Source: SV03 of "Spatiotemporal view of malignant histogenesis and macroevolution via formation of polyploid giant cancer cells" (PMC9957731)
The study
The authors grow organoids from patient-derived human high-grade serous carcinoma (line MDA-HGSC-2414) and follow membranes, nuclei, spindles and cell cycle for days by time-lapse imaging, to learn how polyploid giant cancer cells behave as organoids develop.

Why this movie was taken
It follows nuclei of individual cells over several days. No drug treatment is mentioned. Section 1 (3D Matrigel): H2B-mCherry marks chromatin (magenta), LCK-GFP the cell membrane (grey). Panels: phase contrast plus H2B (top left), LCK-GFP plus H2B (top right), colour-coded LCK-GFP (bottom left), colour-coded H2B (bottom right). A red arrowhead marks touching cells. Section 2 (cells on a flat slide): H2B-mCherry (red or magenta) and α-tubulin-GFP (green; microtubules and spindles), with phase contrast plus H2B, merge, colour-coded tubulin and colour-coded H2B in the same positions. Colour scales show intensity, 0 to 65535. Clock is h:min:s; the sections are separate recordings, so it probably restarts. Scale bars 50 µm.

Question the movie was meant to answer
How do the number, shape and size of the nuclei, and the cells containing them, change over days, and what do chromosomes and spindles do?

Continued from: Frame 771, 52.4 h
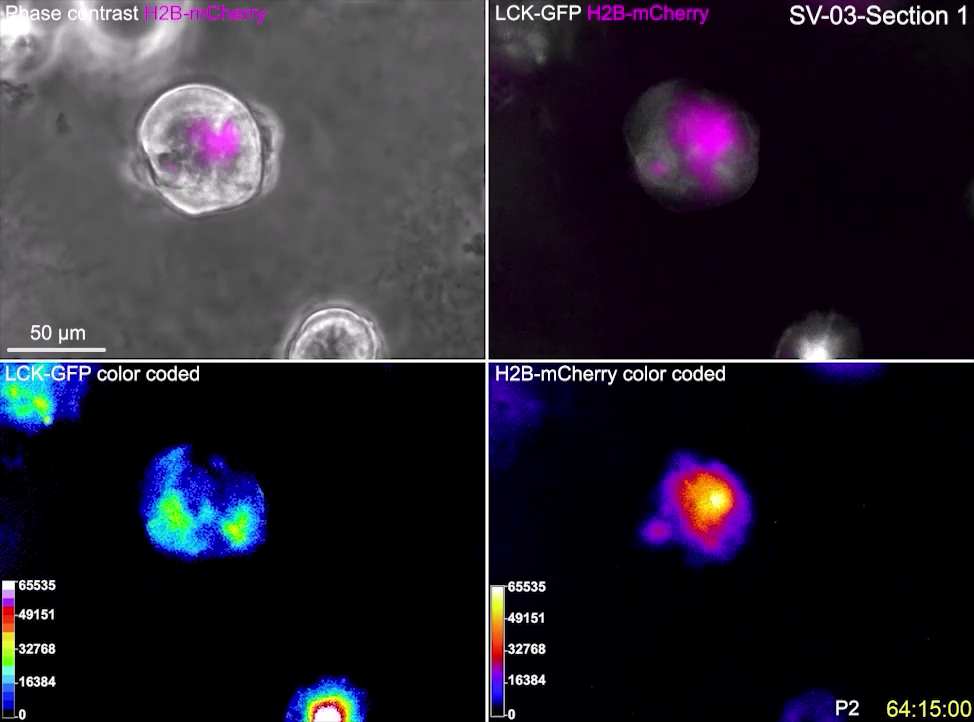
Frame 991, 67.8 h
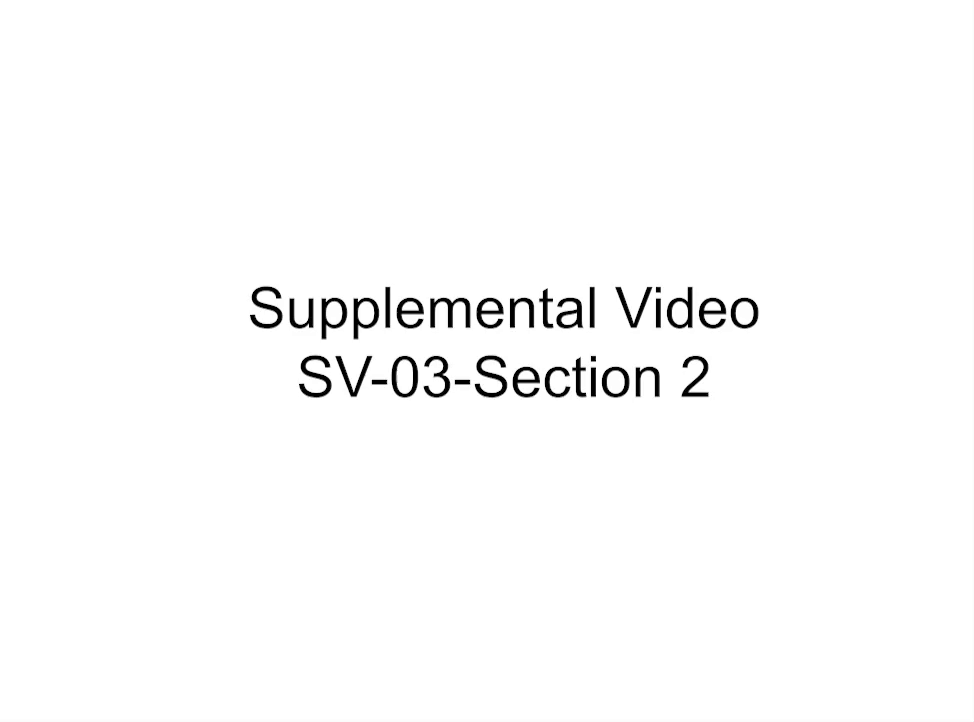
The giant cell re-enters interphase, and a small chromatin-containing body is shed from it. From 64:15 on the clock its H2B-mCherry mass spreads from a bright peak into a broad, lobed body by 74:15, consistent with decondensation and nuclear swelling. It stays one main cell about 67–69 µm across through 119:15, with no further growth and no new mitosis in these 55 hours, a longer gap than between its first three mitoses.

From 65:15 the small H2B-mCherry body lies outside in an attached bud. Release of an enclosed cell fits its separate compartment during mitosis; highly unequal cytokinesis or budding could also explain it. Some entotic inner cells escape alive elsewhere (PMC10907354), but here the chromatin shrinks and brightens by about 82:15 beside a smaller fragment, suggesting pyknosis and death rather than a viable daughter.

LCK-GFP strengthens at the bud's base and in an internal band, without matching brightening in a neighbour, so membrane accumulation is plausible. Another neighbour becomes granular and blebbed, probably dying.

Section 1 ends here. Its repeated failed mitoses account for the lobed nucleus; whether the original partner was fused or enclosed remains unresolved.

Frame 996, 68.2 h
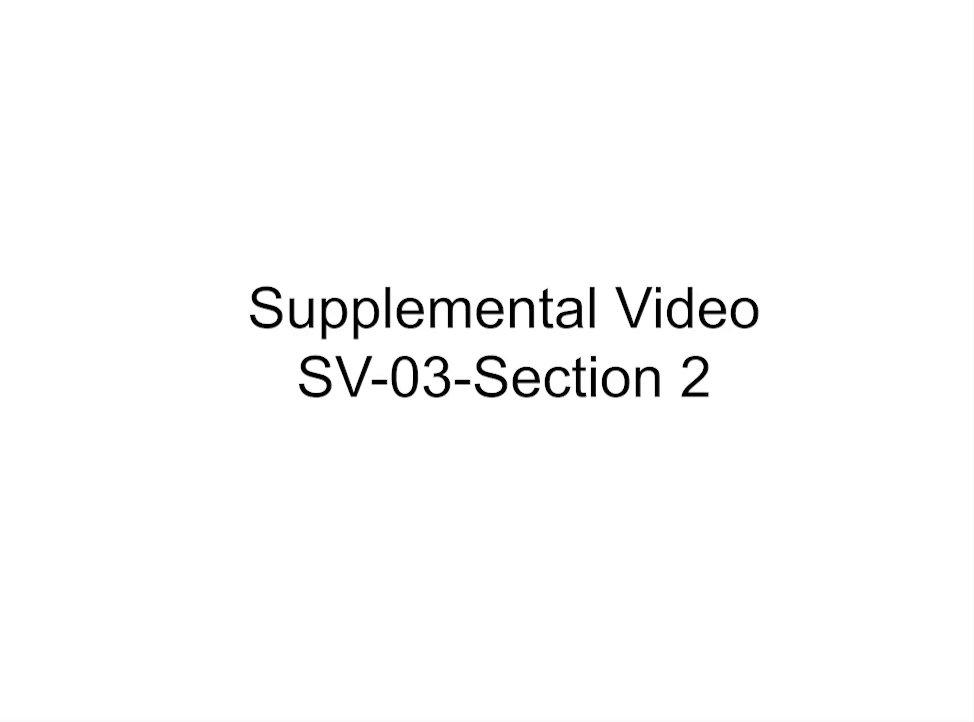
No cells are visible in this interval, only the title card for Section 2, so it adds no evidence about the Matrigel cell. That cell repeatedly entered mitosis and left it undivided; how its original partner was incorporated, and what its shed body was, stay as open as they were when Section 1 ended.

The next cells are a separate recording on a flat slide, so they should not be read as later stages of the Matrigel cell. Flat culture also changes adhesion and cell spreading, which can alter mitotic rounding and cytokinesis. The useful gain is α-tubulin-GFP alongside H2B-mCherry. In Section 1, scattered chromosome clusters and a many-lobed cortex pointed to multipolar division, but microtubules were unlabelled. Here spindle poles can in principle be counted directly, and spindle disassembly without chromosome separation would indicate slippage, whereas separation followed by a failed furrow would indicate cytokinesis failure. Without a membrane marker, however, fusion and cell enclosure will be harder to judge.

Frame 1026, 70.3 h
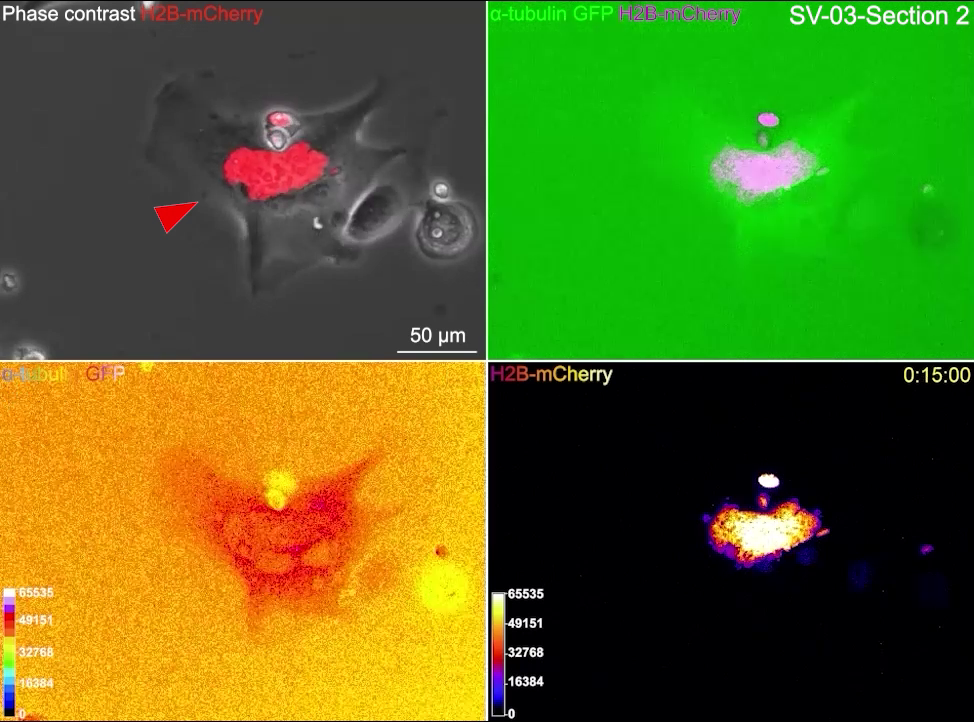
Section 2 opens with a cell that is already giant and apparently in interphase, so how it became polyploid lies outside this recording. At 0:15 on the clock it is spread flat across roughly 150 µm, with pointed extensions, as expected of a cell adhering to a stiff surface rather than rounding up for mitosis.

H2B-mCherry fills an irregular region about 65 by 35 µm, edged with small, dim knobs that could be nuclear blebs or micronuclei. α-Tubulin-GFP shows no spindle poles. It is enriched across the central cytoplasm and outlines several rounded, weaker zones within the chromatin region, which favours multiple nuclei or deep lobes packed together over one smooth nucleus, although high background limits detail.

Two rounded, phase-bright bodies sit at the cell's edge. One contains compact, intense H2B-mCherry and both have little tubulin-GFP, suggesting dead-cell remnants with pyknotic chromatin; whether they came from this cell is unknown.

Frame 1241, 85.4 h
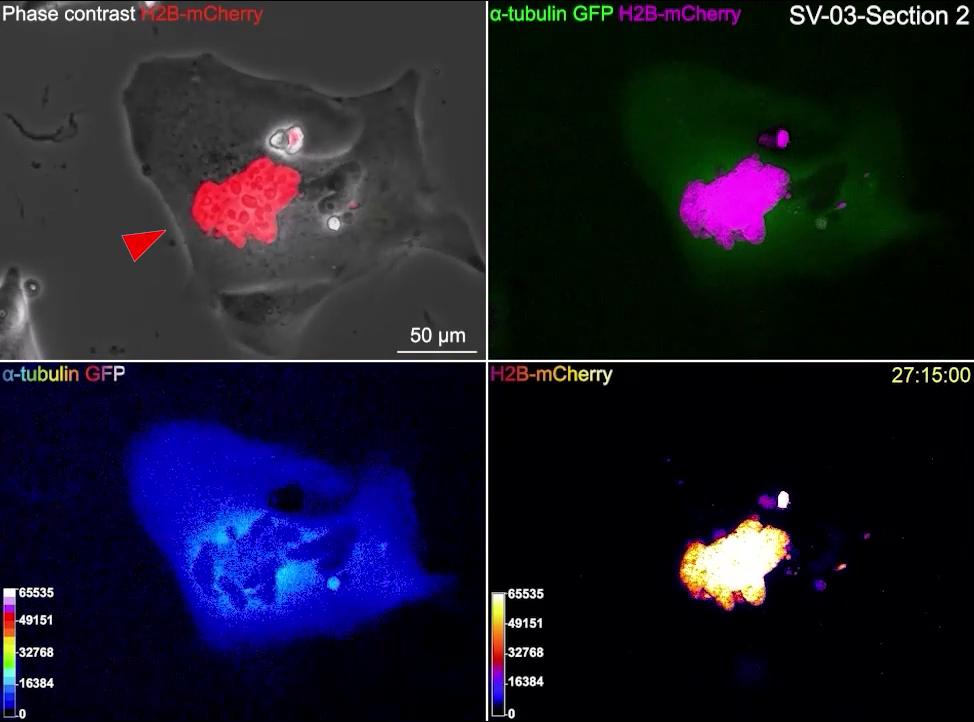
The giant cell spends these 27 hours by the clock spreading and remodelling its nucleus, with no sign of division. It pushes out broad, thin lamellae on the side facing away from its tapered extensions, reaching roughly 220 µm across, probably through actin-driven protrusion and new adhesions.

H2B-mCherry expands from about 65 by 35 to 68 by 57 µm, with clearer knobs at its edge. Dark ovals inside are probably nucleoli, supporting interphase. α-Tubulin-GFP forms no spindle poles; instead it rims the chromatin by 18:15 and later runs between its lobes, strengthening the reading of a multilobed or multinucleate cell. Its transient enrichment beside a tapered extension (13:45–18:15) may reflect thicker cytoplasm or bundled microtubules. The overall GFP fall is shared by the background.

A small H2B-mCherry fragment separates from the main mass by 9:15, as a micronucleus or debris. By 22:45 a tubulin-poor, largely chromatin-free zone appears beside the nucleus, perhaps a vacuole. The pyknotic remnants now lie within the cell's outline, but engulfment is not shown.

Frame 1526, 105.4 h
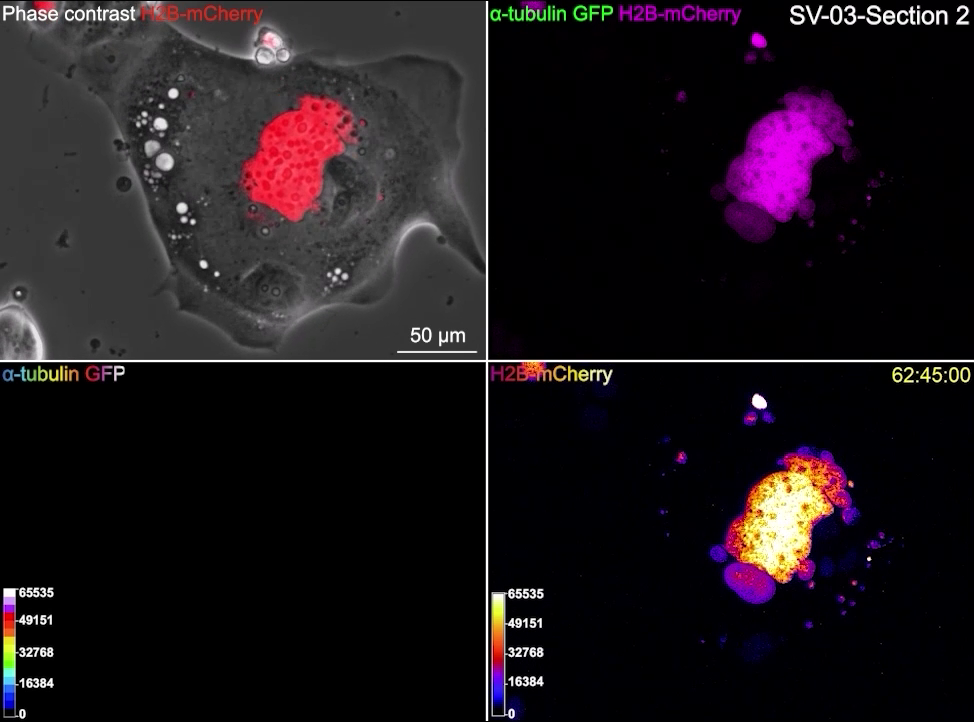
The giant cell enters mitosis soon after 27:15, attempts a multipolar division, and ends as one cell with more chromatin bodies. At 28:45 on the clock H2B-mCherry turns coarsely speckled and several α-tubulin-GFP foci appear around and away from the chromatin, as expected of prophase with extra spindle poles. By 29:15 the sheet collapses and tubulin concentrates over the chromosomes; from 29:45 to 30:45 the cell is a ball about 62 µm across, too bright in tubulin to count poles. At 31:15 it pinches into at least three lobes, one carrying a little chromatin. At 31:45 that lobe is a round bud on a narrow neck, and a chromatin arm reaches into a respreading lamella. By 32:15 the bud has been drawn back and the cell respreads as one. Furrows therefore form but regress, and chromatin left outside the main mass probably founds separate nuclei and micronuclei.

By 39:15 nucleolus-like holes mark interphase. Dim H2B-mCherry bodies surround the main mass, and one smooth oval body, about 33 by 26 µm by 62:45, persists as a probable separate nucleus. α-Tubulin-GFP dims as the cell flattens and is undetectable by 51:15, so interphase microtubules can no longer be judged.

Small phase-bright vesicles appear by 32:15; from 45:15 they accumulate near one edge and some reach about 11 µm, perhaps as macropinosomes, vacuoles or lipid droplets. The pyknotic remnants move outside the cell.

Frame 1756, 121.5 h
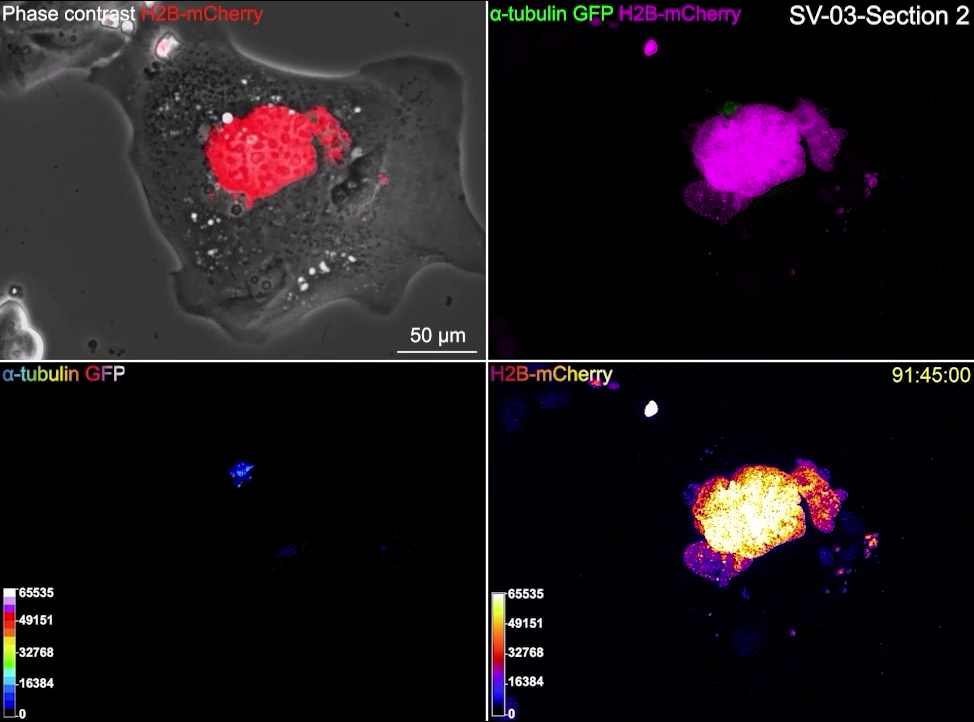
The giant cell spends most of these 29 hours in interphase, then begins what looks like another prophase. Through 86:45 on the clock it stays spread, with nucleolus-like holes, while its chromatin mass slowly turns within the cell and a cleft leaves the dimmer lobed part joined mainly at one end. No furrow forms.

By 91:45, H2B-mCherry is brighter and coarser in the main mass, and the smooth oval nucleus has turned speckled and irregular. Similar changes in several chromatin bodies suggest a shared cytoplasmic signal, probably CDK1-driven condensation. A speckled α-tubulin-GFP focus about 16 µm across appears beside the chromatin, absent half an hour before, with two fainter spots elsewhere. Speckled chromatin and tubulin foci also preceded retraction at 28:45, so these are probably early spindle poles. Stress, tubulin aggregates or autofluorescence remain possible without a clear spindle. The cell would be entering mitosis some 63 hours after the previous attempt.

The large phase-bright vesicles are gone from the edge by 86:45, and smaller granules are scattered through the cytoplasm by 91:45, perhaps through fusion, release or breakdown.

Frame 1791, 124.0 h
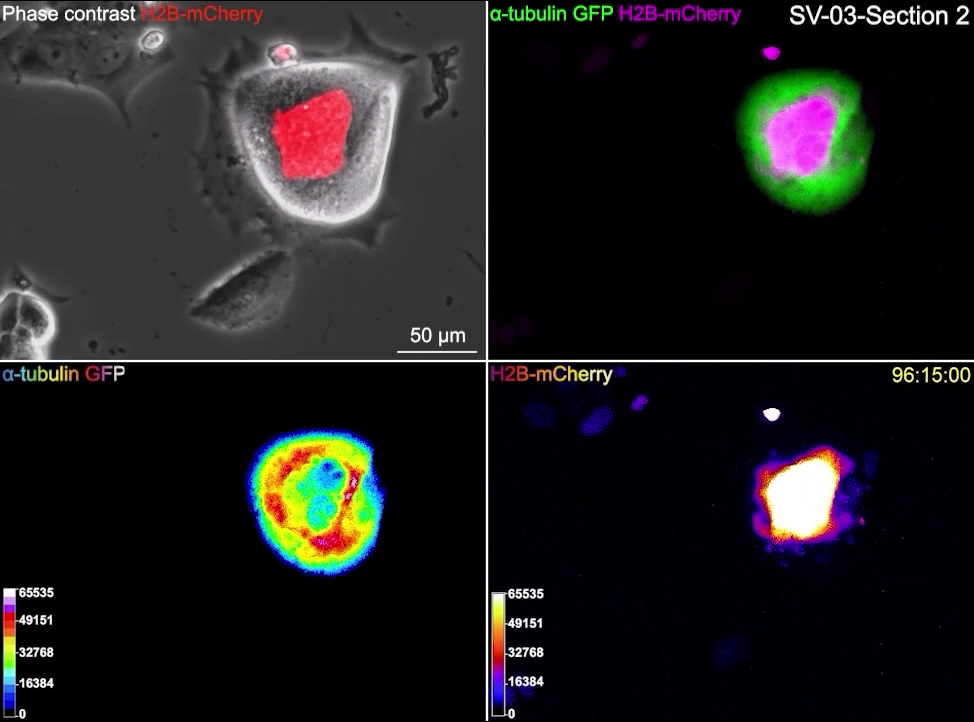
The giant cell enters mitosis and again leaves it as one cell, supporting the earlier suspicion of condensation. Within 30 minutes (92:15 on the clock) it collapses from a sheet over 200 µm across into a ball of roughly 80 µm, as cortical tension rises and adhesions release. The ball was about 62 µm across at the first mitosis, so cell volume has roughly doubled if both are spherical: one round of growth without division.

H2B-mCherry gathers into a compact mass that is several-pointed at 94:45, when shallow notches cut the cortex on several sides, and four-pointed at 95:15. Multiple corners and multiple notches suggest multipolar chromosome organisation, but saturated α-tubulin-GFP hides the poles. Rounding lasts about three hours, roughly twice as long as before, and no lobe or bud pinches off this time.

By 95:45 the cell is respreading, with pointed lamellae by 96:15. α-Tubulin-GFP falls and is excluded from several rounded zones over the chromatin, as expected when nuclear envelopes re-form, and small H2B-mCherry bodies surround the mass. No separated daughter sets or completed furrow appear in half-hourly views, so slippage or failed multipolar segregation is likely, probably leaving a multinucleate or multilobed polyploid cell. Retraction also exposes a neighbour with a dim nucleus, probably overlapped before.

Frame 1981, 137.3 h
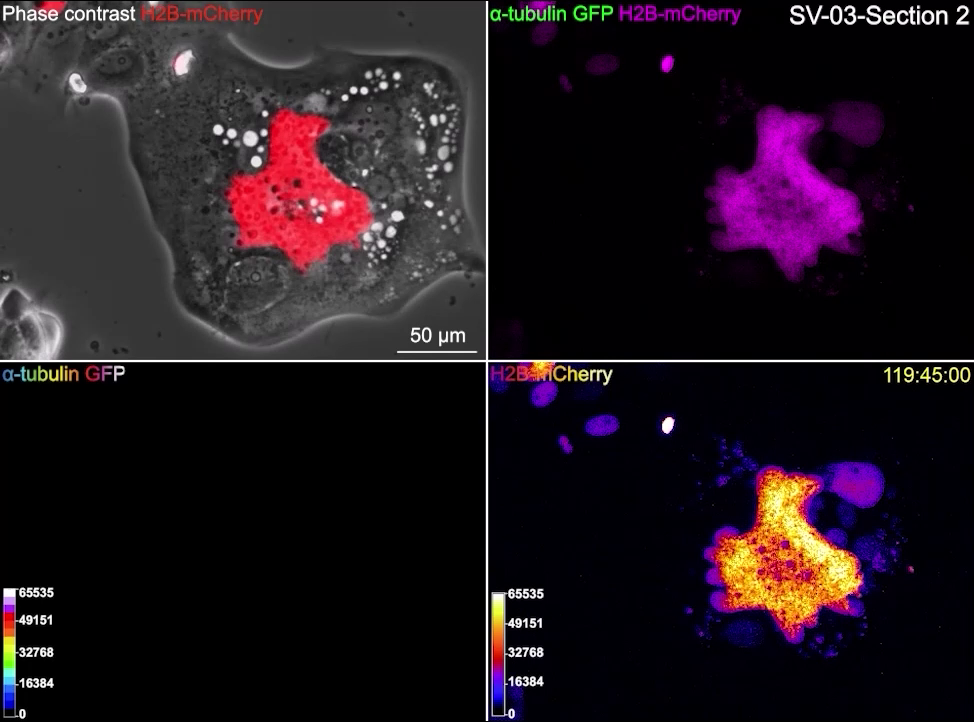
The giant cell returns to interphase as one body, with no furrow or second rounding, strengthening the case for mitotic exit without division. By 100:15 on the clock it has respread beyond 200 µm, and α-tubulin-GFP has dropped to flecks and then below detection, as expected if flattening thins a dilute pool. H2B-mCherry spreads from about 55 to 100 µm and dims, while nucleolus-like holes reappear, consistent with decondensation in a flattening, multilobed nucleus. Small chromatin bodies persist around it, and a separate dim one about 34 µm wide is clear by 107:45, probably another nucleus.

Vacuoles crowd the nucleus by 100:15, swell or merge to about 45 µm by 103:45, then shrink to small vesicles by 119:45. They probably helped indent the chromatin, though its lobes outlast them. Their swelling and shrinkage favour fluid-filled macropinosomes or endolysosomes over lipid droplets. Smaller vesicles also appeared as the cell respread after its first mitosis, so vacuole formation may accompany mitotic exit or the rapid membrane changes of respreading. The neighbour's dim nucleus is overlapped again; engulfment is not shown.

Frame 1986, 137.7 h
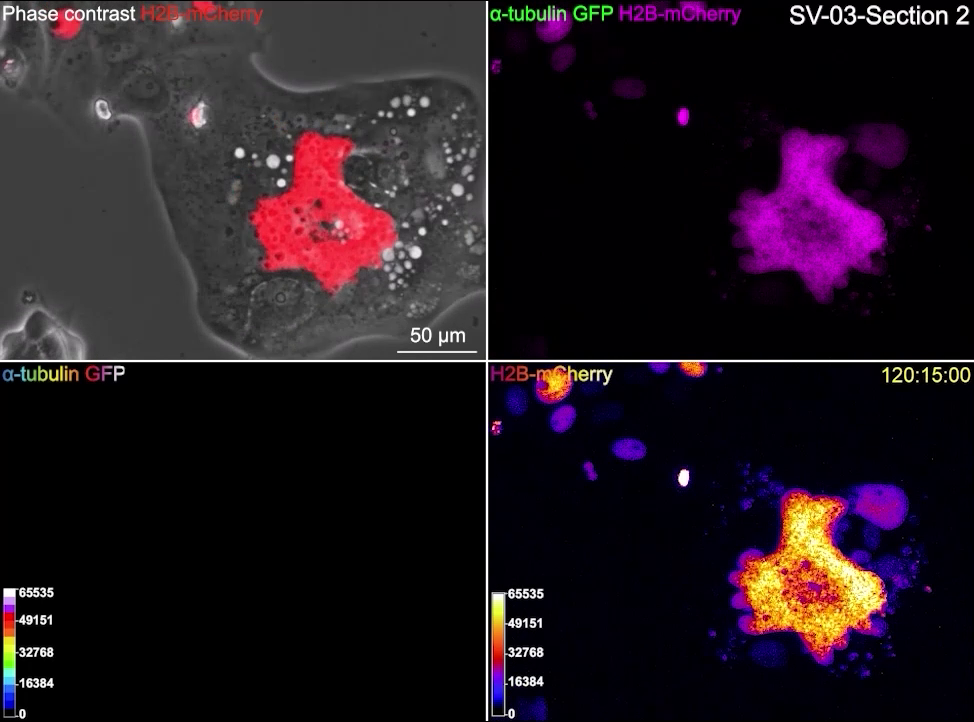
The giant cell stays in interphase over these 30 minutes, to 120:15 on the clock. Its lobed H2B-mCherry mass keeps the same outline, marginal knobs and separate dim nucleus, with no rounding, condensation or furrow. The whole field shifts together, so neither the cell nor the nuclei newly in view have migrated. α-Tubulin-GFP remains below detection, so microtubules cannot be judged.

The clearest internal change is near the chromatin's centre, where several small H2B-poor spots give way to a more obvious gap roughly 8 µm long. A phase-bright vesicle lies beside it, so vesicles probably press into the nucleus from above or below, or lie in a cleft between lobes. Some central holes I called nucleolus-like may therefore be such indentations. The surrounding vesicles also rearrange and appear slightly fewer on one side of the nucleus, consistent with continuing endolysosomal movement or fusion, though focus could contribute.

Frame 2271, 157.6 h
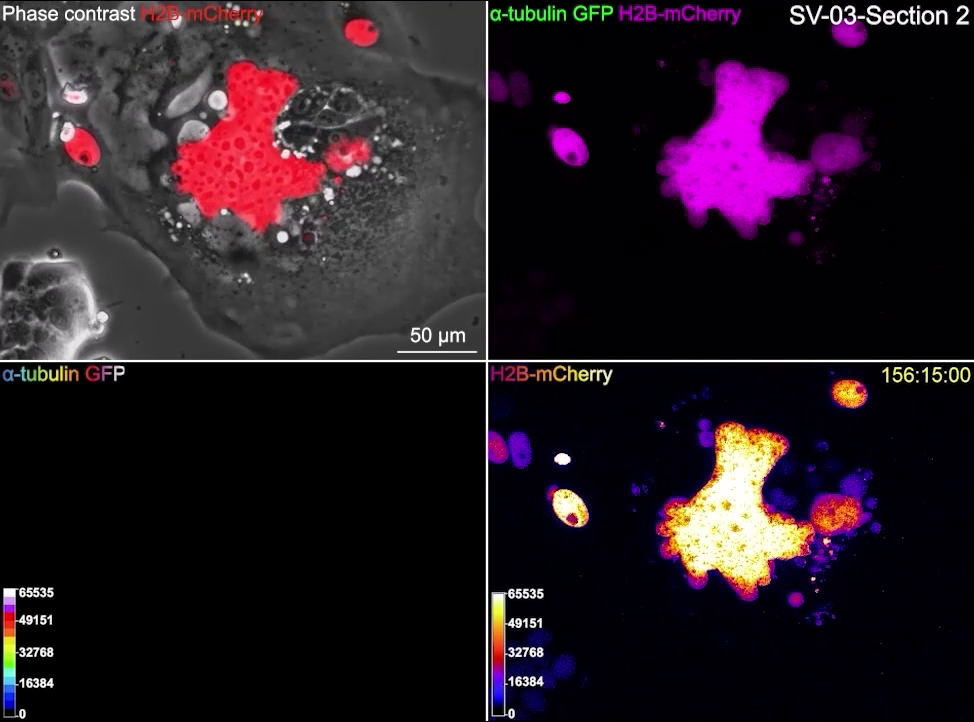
The giant cell stays in interphase to 156:15 on the clock while another round of vacuoles temporarily deforms its nucleus. A vacuole about 15 µm across lies over an H2B-poor disc at 126:15. A second, about 25 µm at 138:15, swells to roughly 45 µm by 140:15 and pushes chromatin into a deep notch at the nuclear edge. The disc and notch later fill in, so the vacuoles probably press chromatin aside without destroying it, supporting the indentation reading. Small holes remain scattered through the mass after those vacuoles have gone, so many are still probably nucleoli. By 156:15 large vacuoles are fewer, leaving a granular, bright-rimmed network in a nuclear notch, perhaps from collapse or endolysosomal remodelling.

The main lobes persist and the cell never rounds, so no further mitosis occurs here and these vacuoles, unlike the earlier ones, do not follow one closely. H2B-mCherry brightens without much nuclear enlargement, and neighbouring nuclei brighten too, so reporter accumulation or acquisition is as plausible as DNA replication. α-Tubulin-GFP still shows no spindle. A neighbour's bright oval nucleus approaches the giant nucleus, probably by migration, but remains separate.

